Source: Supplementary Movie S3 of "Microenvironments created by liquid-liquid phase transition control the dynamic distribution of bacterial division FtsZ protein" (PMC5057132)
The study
The authors mix purified E. coli FtsZ with pairs of crowding polymers that separate into two liquid phases, in bulk or inside lipid-coated droplets in oil, and examine where FtsZ goes in its GDP and GTP forms. There are no living cells. GTP triggers FtsZ to assemble into polymers, and FtsZ hydrolyses GTP.

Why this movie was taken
It is the time series for droplets holding a PEG-rich and a DNA-rich phase (short salmon sperm DNA fragments), bounded by E. coli lipids. Green is FtsZ carrying a tracer of FtsZ-Alexa 488; neither PEG nor DNA is shown in a separate colour here. The matching figure used a 1:1 phase ratio, 12 µM FtsZ and 0.75 mM GTP; that the movie is the same sample is likely but not stated. Single confocal field with many droplets, one image every 3 min for about 50 min; time zero is 2 h 15 min after GTP addition. No scale bar or clock.

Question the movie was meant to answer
Does the form or location of FtsZ inside the droplets change over this period, and is it alike in all droplets?

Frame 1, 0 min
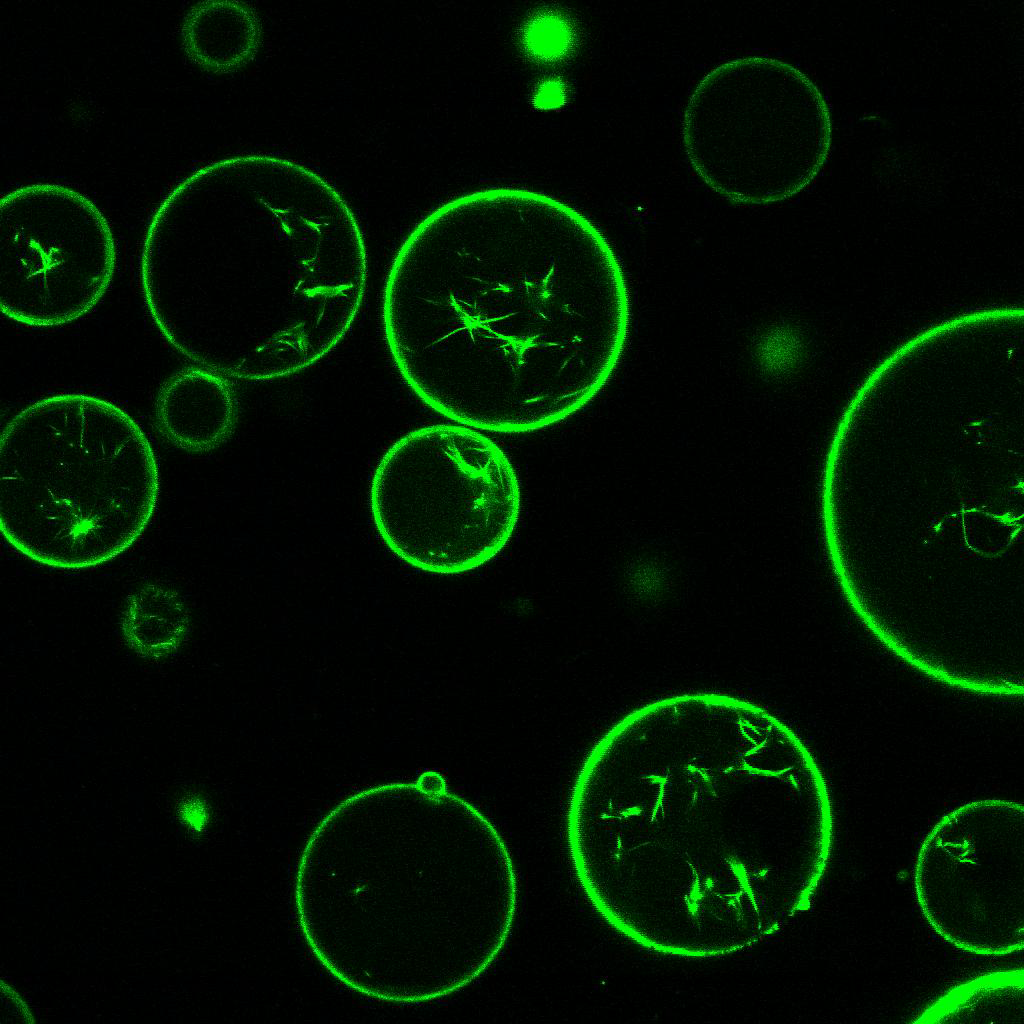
Each droplet is a cell-sized container without living cells: E. coli lipids enclose a PEG-rich and a DNA-rich solution, both crowded, with FtsZ inside. FtsZ, the tubulin-like GTPase that forms the division ring in bacteria, assembles head to tail into filaments when it binds GTP. Hydrolysis makes the filaments labile, so they turn over while GTP lasts and fall apart as GDP accumulates. Crowding favours assembly and packs filaments into bundles thick enough to see here. The movie asks whether these bundles and their location last as GTP runs down.

At 2 h 15 min after GTP addition, FtsZ is still assembled in many droplets, as branched, star-like bundles in the lumen. It also lines the lipid boundary as a bright rim. E. coli FtsZ normally needs ZipA or FtsA to anchor to membrane, so this is probably crowding-driven or nonspecific accumulation. In several droplets the bundles occupy one side and leave a rounded, dark region empty, suggesting that one phase excludes them; without a phase marker, I cannot tell which.

The droplets already differ: some show a rim with few or no bundles. They may hold less FtsZ or GTP, have disassembled earlier, or have bundles outside this optical section.

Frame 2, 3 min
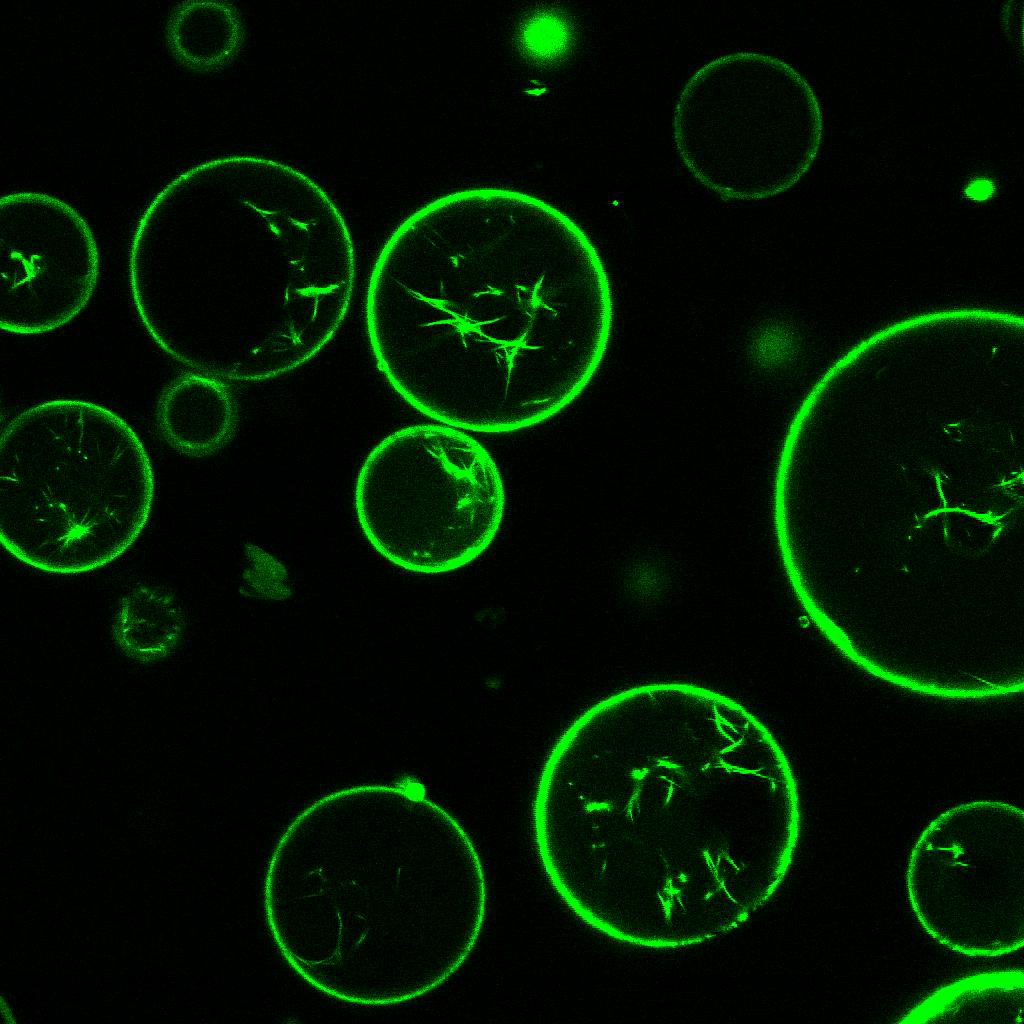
FtsZ stays assembled, and each droplet largely keeps its own bundle network over these three minutes. The droplets drift by different amounts, but their branched bundles travel with them, still recognisable and on the same side of the lumen, and the empty rounded regions persist. Single filaments in dilute solution turn over fast, so the lasting shapes suggest that crowding holds filaments together in bundles, even if subunits still swap unseen. Their persistence does not show that GTP remains: bundles formed by high concentrations of PEG showed no depolymerisation in the interval tested in bulk (PMC4752323).

The bundles are not rigid or fixed in place: in the upper central droplet the star's arms look longer and more connected. Growth, rotation or a slight focus shift could each do this.

The lower-left droplet, almost bare before, now shows thin, curved bundles. Its small attached neighbour has also changed from a ring to a filled spot, so a different plane is probably in view. This favours out-of-section bundles over early disassembly for that droplet, though new assembly remains possible. The upper-right droplet still shows only a rim.

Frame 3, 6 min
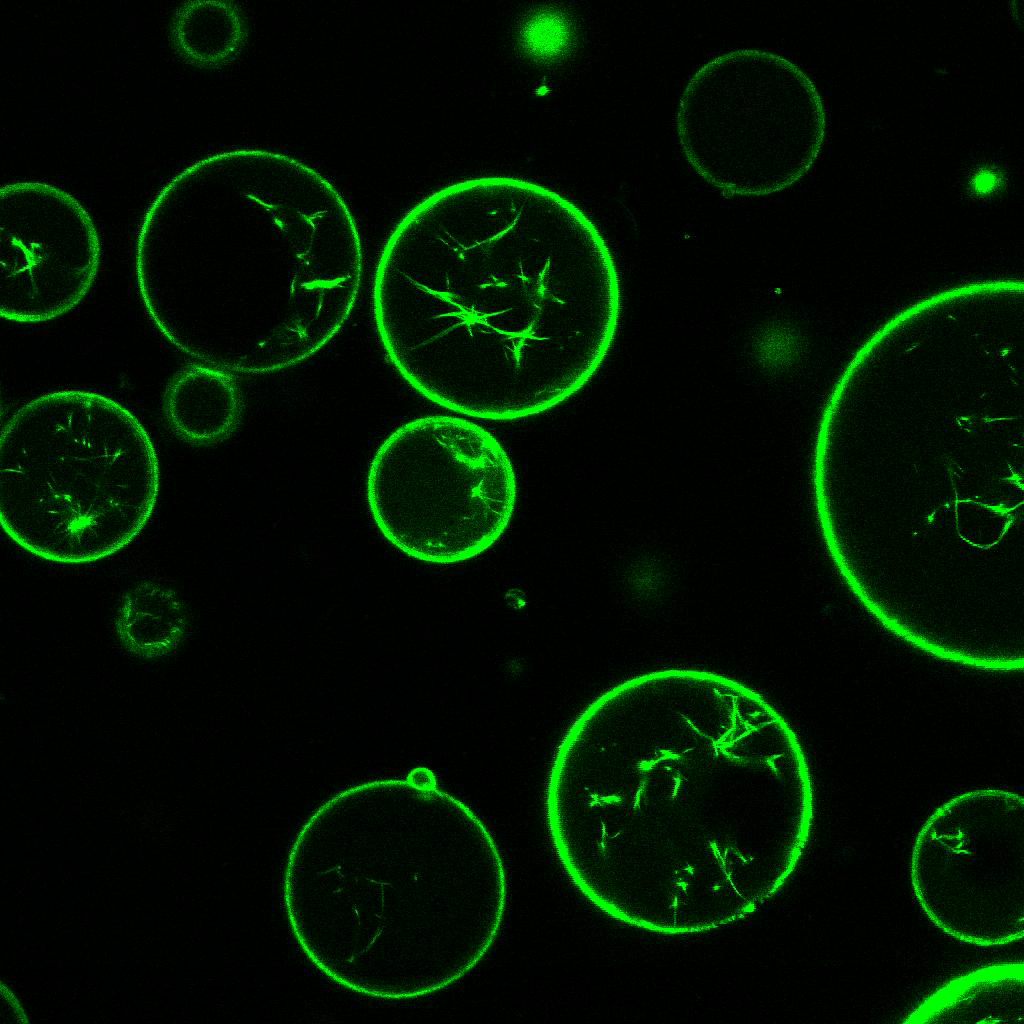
FtsZ remains bundled, and the networks move with their droplets while their branches hold together. In the large right droplet, a smooth loop hangs below the branched bundle. It was already there at 0 min and fainter at 3 min, so it is moving through the section rather than newly assembling. Such a tight curve shows that the bundle can bend; it may follow a buried phase boundary, but nothing here marks one. The long bundle now sharp in the upper central droplet also overlies earlier faint streaks, while the star below it persists.

In the lower-left droplet, the attached neighbour is a ring again, yet thin bundles remain. This weakens my focus-only explanation: the bundles may also have moved, rotated or assembled.

Elsewhere, the rounded empty regions and bright rims persist, and the upper-right droplet still shows only a rim. FtsZ shows no general disassembly, either because GTP remains or because crowded bundles release subunits slowly after it is spent; the frames cannot separate the two.

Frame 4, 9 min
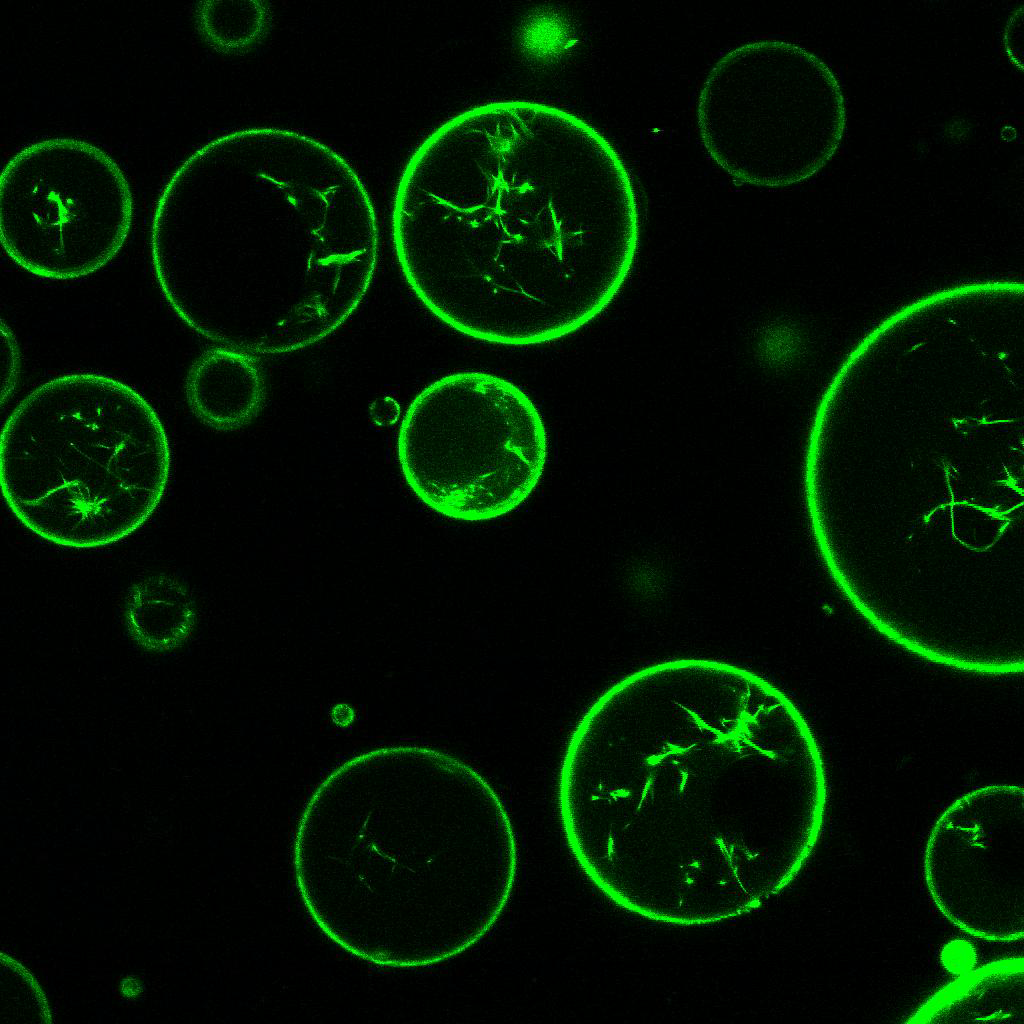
FtsZ remains bundled, and the biggest apparent changes probably come from whole droplets turning rather than from assembly or disassembly. The upper central droplet has moved farthest, separating from the smaller droplet below, and its star is replaced in this section by a different set of branched bundles although its outline keeps the same size. The smaller droplet also moved: its upper tangle has shrunk while short bundles now crowd its lower edge, though its rounded, bundle-free region persists. Rolling would bring other parts of each network into view; flow or local remodelling could contribute.

Droplets that shifted less support this. The crescent network in the upper left droplet, the branches in the lower central one and the loop in the large right one remain almost unchanged, so bundles can keep their shape for many minutes.

The lower-left droplet's bundles are rearranged again, and its small neighbour has left the section. A diffuse patch marks the same place on the rim, so the neighbour has probably turned out of plane with the droplet rather than detached. The tiny free ring nearby may be another body.

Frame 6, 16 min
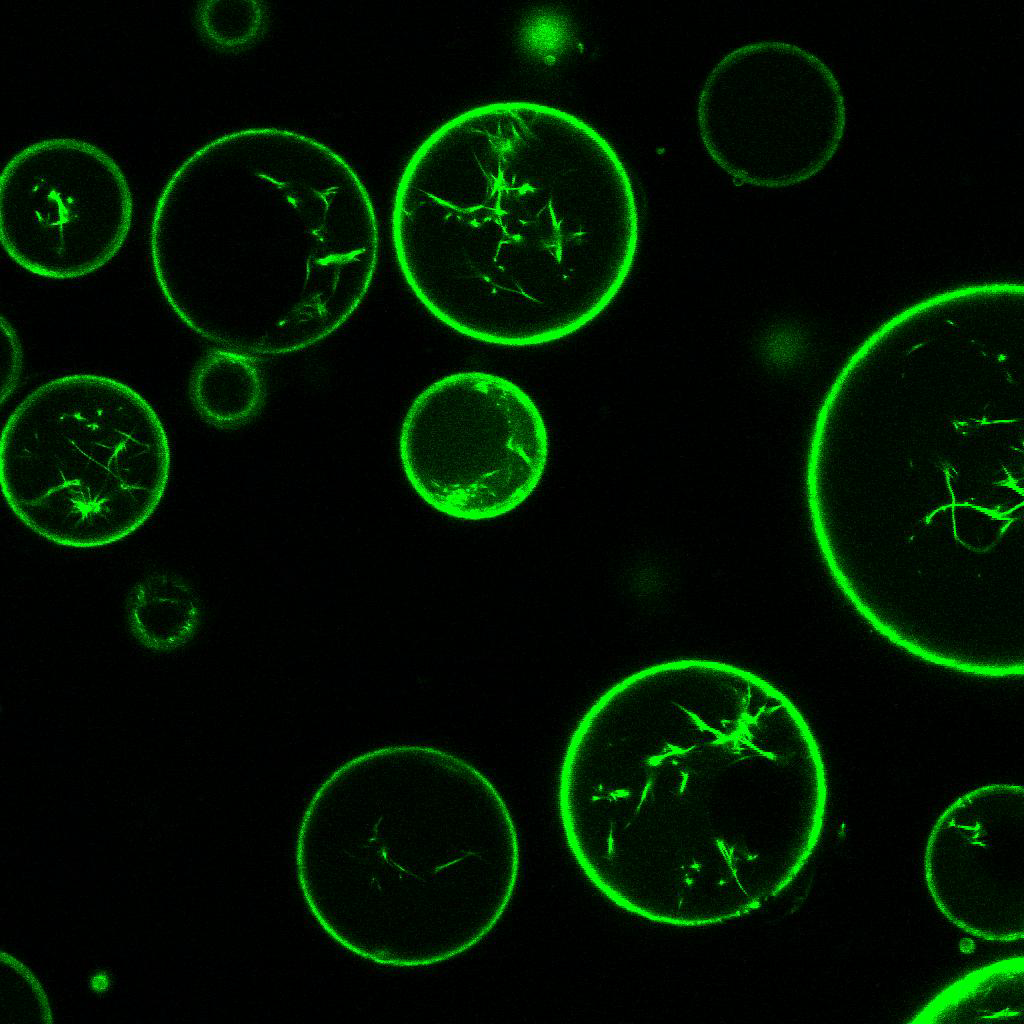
FtsZ stays bundled through these six to seven minutes, and most networks now hold almost every branch in place. The upper central droplet has barely moved and keeps the pattern it showed at 9 min, which fits a change of section then rather than reassembly.

The small central droplet has begun to differ without moving. Diffuse FtsZ between its bundles rises by about a sixth, and its dimmer phase brightens a little too, while the diffuse signal in most large neighbours hardly changes. Its bundles may be starting to release subunits.

In the lower-left droplet a bundle builds up on the right side over two successive frames while the droplet hardly shifts. Its few thin bundles are probably less entangled and freer to drift or turn, though local growth could do the same. The upper-right droplet still shows only a dim rim, perhaps because it holds too little FtsZ to bundle.

In dilute solution, FtsZ using a few GTP per minute would spend 0.75 mM, if that applies here, in well under an hour. Crowded bundles probably hydrolyse GTP or release subunits more slowly.

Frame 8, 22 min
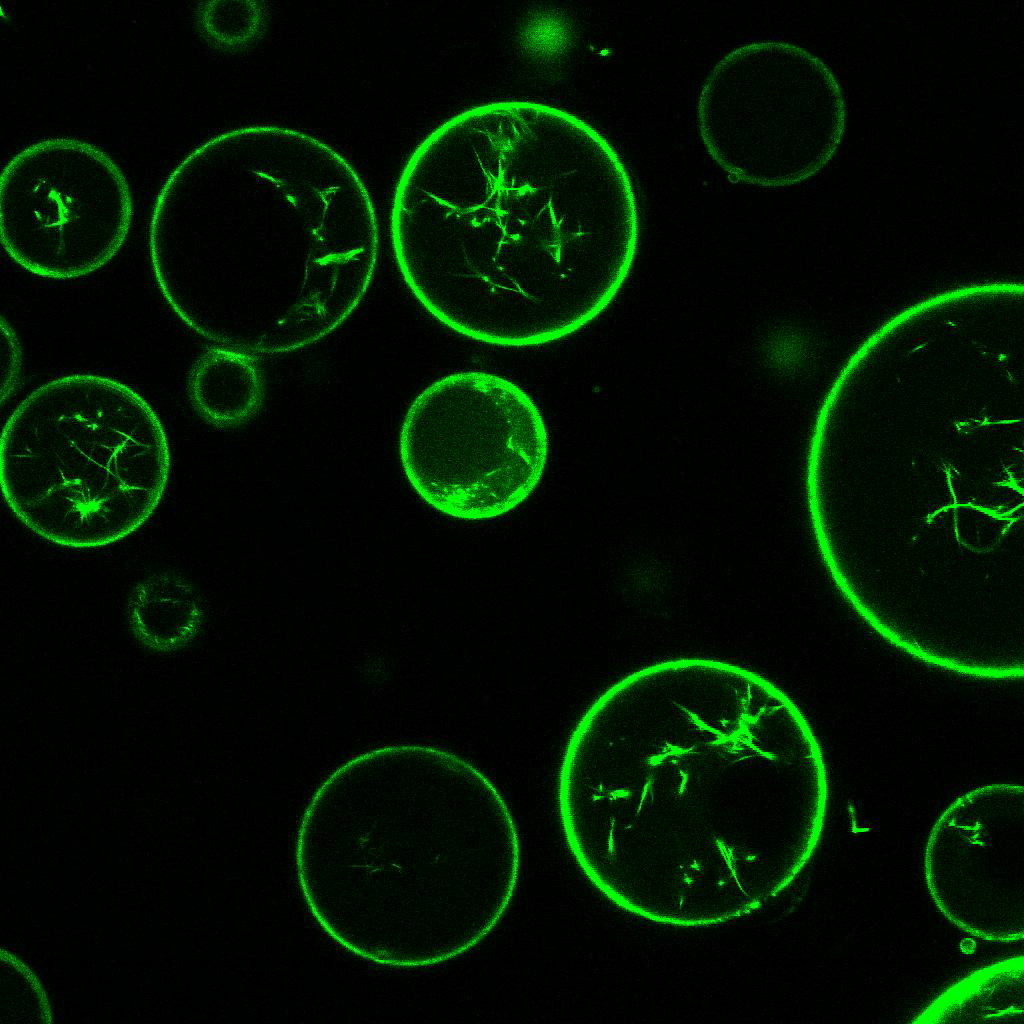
FtsZ networks in most droplets have stopped rearranging at this scale. The star in the lower central droplet, the crescent in the upper left and the loop in the large right droplet keep nearly every branch for another six minutes. Probably the bundles are entangled and cross-linked by crowding, in a viscous solution; subunits could still exchange without changing these shapes. In the lower central droplet, a fine bundle curves along the upper edge of the dark, empty region, suggesting that bundles can bend around the boundary of the excluding phase.

The small central droplet keeps its bundle pattern, but diffuse FtsZ goes on rising, now about a third above its 9 min level in both phases. The droplet has not moved or shrunk, so bundles here, or just outside the section, are probably releasing FtsZ. Most neighbours show no such rise, so this is not field-wide GTP exhaustion.

The lower-left droplet again differs: the bundle on its right largely disappears by 19 min, and only faint pieces remain at 22 min, although the rim hardly changes. The reversal makes local growth less likely and favours thin bundles drifting or turning through the section, but local disassembly remains possible.

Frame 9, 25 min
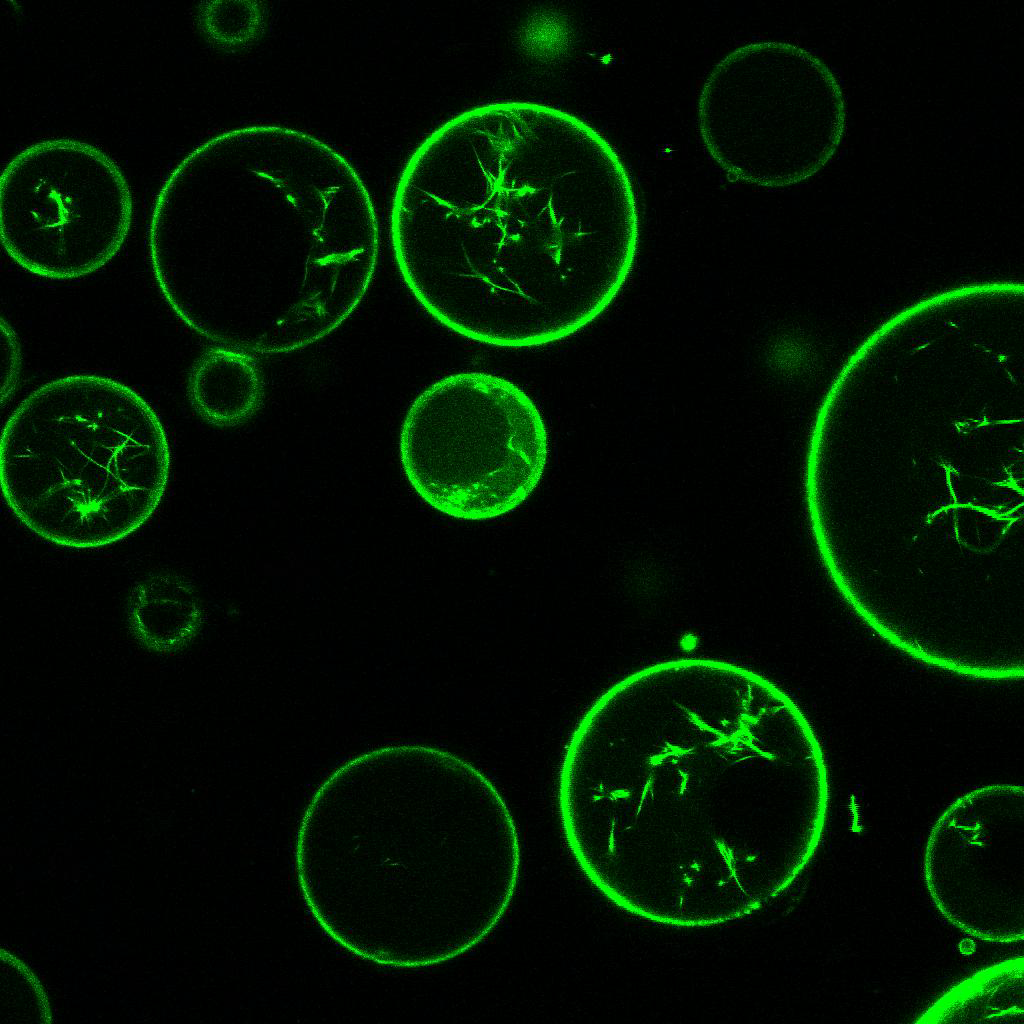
FtsZ networks in nearly all droplets are unchanged after another three minutes: the star and the fine curved bundle in the lower central droplet, the upper-left crescent and the loop in the large right droplet keep their branches. Tiny bodies in the oil, by contrast, move freely, and one has arrived above the lower central droplet. The jagged streak beside that droplet has stayed there since about 16 min, so it is not a passing body; its identity is unclear.

The lower-left droplet continues the other way, its bundles reduced to barely visible specks while its rim holds. Drift out of the section and slow disassembly both fit; so few thin bundles would release too little FtsZ to brighten the lumen noticeably.

I called the bundle-free regions empty, but the one in the small central droplet holds a dim, even signal that has grown by about half since 9 min, in step with the crescent around it. The crescent stays a little over twice as bright. Unbundled FtsZ is therefore probably accumulating and dividing between the two phases, although out-of-focus light could contribute. The corner droplet at the lower right brightens between its bundles too.

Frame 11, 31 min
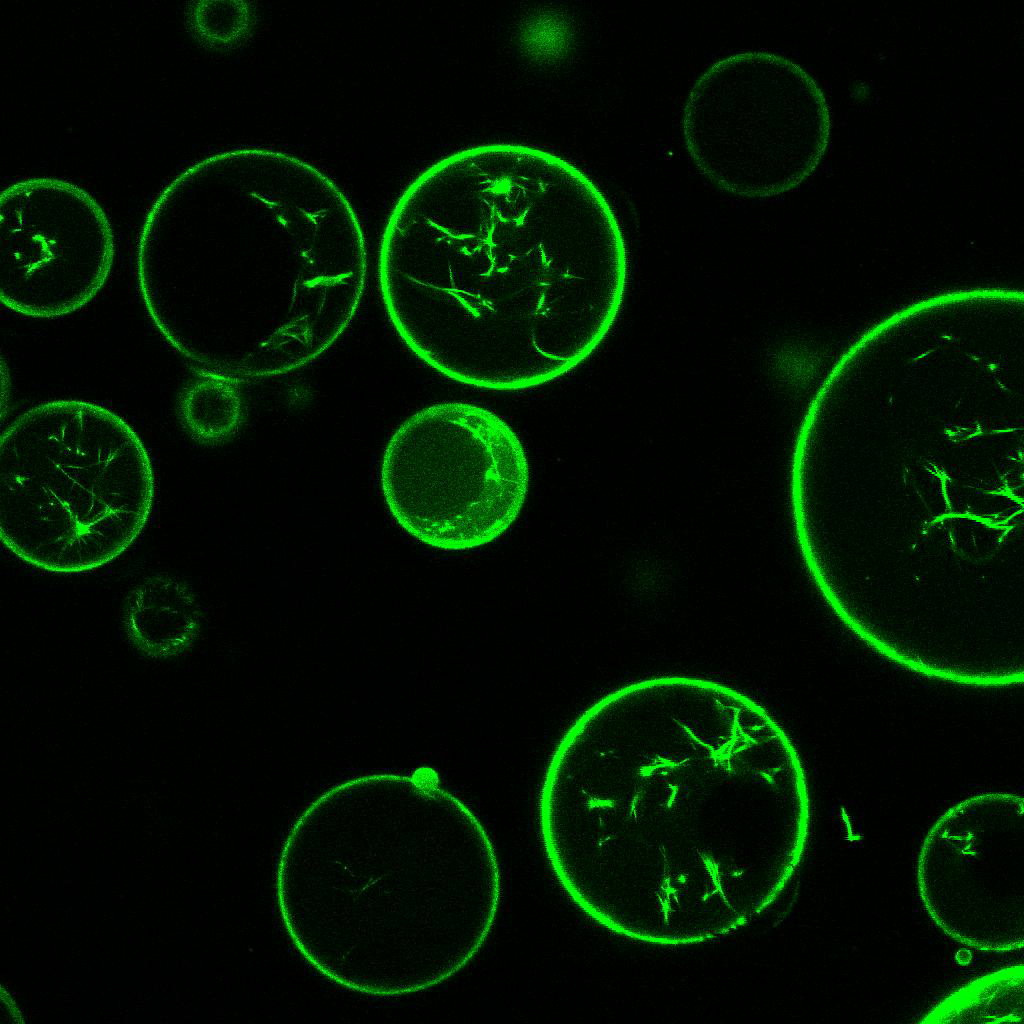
Most FtsZ remains bundled, and the sudden changes probably reflect droplets turning rather than new assembly. Networks hold until 28 min, then nearly every droplet shifts by a different amount and new parts of the bundles appear. In the upper central droplet, a compact star replaces the upper brush and a curved bundle reaches the rim, while its middle branches remain recognisable. The lower-left droplet's small neighbour reappears at its old place on the rim, so that droplet has turned too. Its thin bundles had begun to reappear at 28 min, before this shift, which weakens my disassembly explanation.

The small central droplet now shows its two phases more clearly because diffuse FtsZ keeps rising, by about a fifth in each phase since 25 min. It fills a crescent around the rounded, dimmer phase, and the remaining bundles lie along the boundary between them, one reaching toward the rim. FtsZ therefore favours one phase, and probably also gathers at the interface, where bundles may be held in place or pressed against the excluding phase. The corner droplet at the lower right also brightens between its bundles. Both probably release FtsZ while neighbours stay bundled.

